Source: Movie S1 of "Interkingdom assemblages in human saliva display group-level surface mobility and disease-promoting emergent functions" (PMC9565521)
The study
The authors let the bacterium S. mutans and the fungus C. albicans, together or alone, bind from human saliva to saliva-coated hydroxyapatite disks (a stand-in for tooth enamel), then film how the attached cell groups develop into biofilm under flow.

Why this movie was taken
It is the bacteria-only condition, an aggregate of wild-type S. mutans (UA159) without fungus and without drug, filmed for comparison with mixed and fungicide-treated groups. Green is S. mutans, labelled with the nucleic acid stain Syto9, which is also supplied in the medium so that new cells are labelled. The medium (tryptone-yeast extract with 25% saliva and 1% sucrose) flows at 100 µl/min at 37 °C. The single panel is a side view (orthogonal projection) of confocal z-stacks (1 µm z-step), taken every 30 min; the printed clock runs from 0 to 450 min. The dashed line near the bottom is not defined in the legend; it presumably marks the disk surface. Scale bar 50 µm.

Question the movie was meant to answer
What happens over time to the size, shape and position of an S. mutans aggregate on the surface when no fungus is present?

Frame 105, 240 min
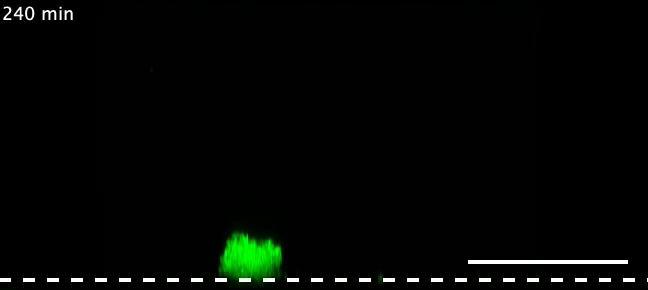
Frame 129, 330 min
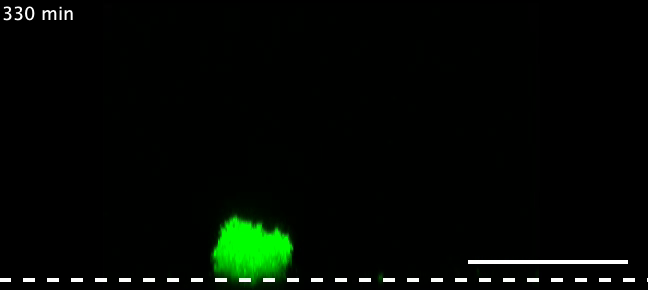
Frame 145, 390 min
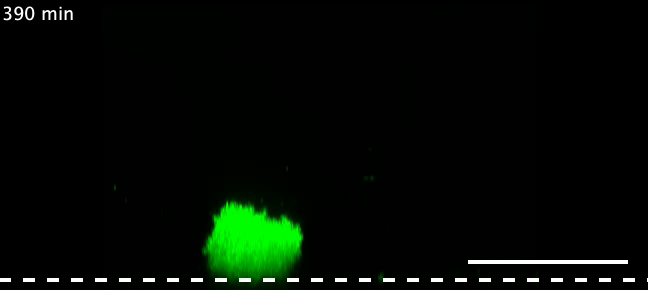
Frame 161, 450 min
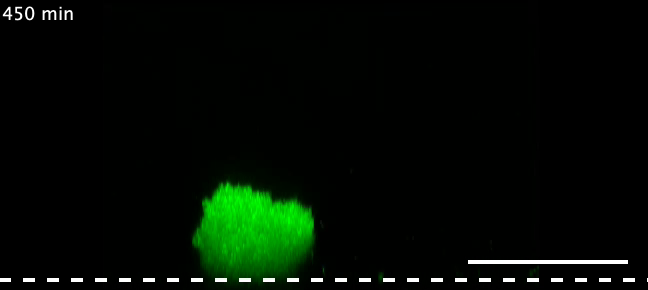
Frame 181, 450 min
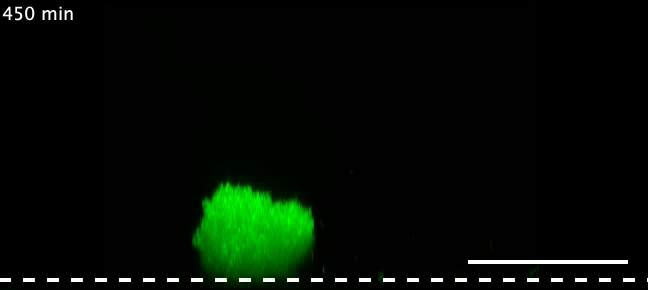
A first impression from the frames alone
The colony enlarges like a scaled copy of itself and keeps its outline. Seen: the peak, notch and lower shoulder recognisable at 240 min are still there at 450 min. By rough eye measurement, peak-to-shoulder spacing grows from about 13 to 20 µm between 330 and 450 min, close to the proportional gain in width. Growth confined to a thin outer layer would tend to add equal thickness everywhere and fill the notch; mixing or fluid-like flow would round it off. Inference: expansion is distributed through much of the volume and cell groups stay locked beside their relatives, as expected of a solid-like, glucan-bound mass.

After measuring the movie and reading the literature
Bacterial clump swells throughout, roughly keeping its outline
One small clump of tooth-decay bacteria grew about twofold in width and height while keeping its coarse upper outline and growing faster as it got bigger, which fits growth through most of its depth rather than only at the skin, although its foot and fine notch did not enlarge in proportion.

What is missing comes first: this is one aggregate in one projection, with no tracked bacteria and no matrix-free control of bacteria alone. Whether neighbours stay locked together, and whether glucan causes it, is untested.

A colony can enlarge in two simple ways. If only a thin skin grows, every part of the surface gains the same distance, hollows fill and linear speed stays constant. If the interior grows too, the body stretches, landmarks separate and linear size accelerates. The first reader saw the second pattern, and the pixels largely agree from 240 min on.

Between 240 and 450 min the aggregate roughly doubled in width and height. Peak-to-shoulder distance grew from 12.8 to 20.9 um between 330 and 450 min, in step with width. Stretching the earlier silhouette predicts the later one better than adding an even layer (overlap 0.92 against 0.88 or 0.79), and the coarse outline persists well above controls. The relative growth rate rose 1.23-fold, whereas active layers of 3 to 10 um predict a fall to 0.64-0.87. A layer of 15 um or more cannot be told from whole-body growth.

It is not a scaled copy. The notch is near the z-step and nearly vanishes by 420 min; under stricter detrending the 240 and 450 min outlines do not match beyond chance; and the foot widened less than the middle. From 150 min the stretch model loses its clear advantage.

Movie S3 offers fungal fragments inside a bacterial mass. An upper one kept about three quarters of the surface height as the surface doubled, a deeper one rose too, and two low ones stayed near the disk. This fits an extending interior above a lagging base. But nystatin kills incompletely inside assemblages, so fungal growth may have lifted some markers, and Movie S3 did not keep its own outline or separate the two models. Shape memory is therefore seen in one body only.

The source paper plots accelerating biovolume, tracks the centroid and prints stills of this movie, without a shape or strain analysis in what I viewed. Its glucan-degraded mixed assemblages look scattered, in keeping with a glucan-held mass. Paula and colleagues already reported homogeneous, matrix-dependent microcolony shape, and others tracked beads on buckling S. mutans colonies. For a body tens of microns across, distributed growth is what nutrient supply would lead one to expect (general knowledge). An ordinary result, with an internal-marker lead worth checking in the raw stacks.

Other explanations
1. Thin outer layer of constant thickness (about 10%). For: the smoothed envelope survives dilation (overlap 0.88, r 0.64); the notch fills late. Against: relative rate rises when layers up to 10 um predict a fall; S3 markers rise.
2. Display effect: brighter stain makes a threshold creep outward (about 5% as main cause). For: brightness and saturation change. Against: absolute thresholds 25-80 and a relative threshold give the same kinetics; landmarks move apart.
3. Projection coincidence: outline features at different times are different cell groups at different y depths (about 15% for the coarse step, more for the notch). For: single projection, notch near z-step. Against: continuity of the coarse step between successive time points.
4. In S3 the fungus lifts the markers (about 25%). For: Fig. S8 shows incomplete nystatin killing in assemblages (about 1.7 log reduction against 2.8 in fungus alone), and fungal area rises 441 to 612 um2 up to 330 min. Against: afterwards fungal area falls to 252 um2 and fragments separate while markers keep rising; fading could hide growth.
5. The lagging foot is light loss with depth (about 35%). For: lower part darkens. Against: persists at threshold 15; S3 low fungal elements stay put, though those may simply be stuck to the disk.

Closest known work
Nearest opened: PMC7070081 (Paula 2020; passages). Same species, senior author's laboratory, apatite surface, sucrose and flow. It follows colonizer volumes, V = a*t^b with median b 2.6, and reports glucan-dependent compact microcolonies with 'morphological homogeneity' over time by a convex-hull ratio. Same: compact form kept during growth, matrix needed. Differs: no outline registration or internal strain; b 2.6 implies nearly constant linear speed, which does not match the acceleration here.
PMC13101519 (2026; passages): beads stuck to S. mutans colonies are carried upward as merging colonies buckle; cohesion and adhesion attributed to EPS. Same: marker tracking and solid-like behaviour in this species. Differs: merging colonies and buckling, not growth of an isolated aggregate.
Not opened, abstract openings only: PMC5569112 (matrix swelling drives V. cholerae expansion), PMC7556879 (growth within elastic matrix builds stress), PMC5015094 (activity inside S. mutans microcolonies).
Left as new: the landmark and stretch-versus-shell measurement on one aggregate, and marker displacement inside one fungicide-treated assemblage.

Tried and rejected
Fine-outline registration with cubic detrend: 240 v 450 within its null; claim dropped. Notch as a landmark: rejected, near the z-step and not monotonic. First automatic tracer in S3 lost the upper fragments and drifted onto a saturated blob; rerun with motion prediction, only later points used. S3 stretch-versus-dilation: affine 0.888-0.953 against 0.875-0.941, too close to decide. S3 overall width is contaminated by cells along the base; height preferred. S1 width fits quadratic (0.36) better than exponential (4.7) or straight line (23.4), so 'accelerating' is claimed, 'strictly exponential' is not. S2 not used for shape because hyphae move the mass.

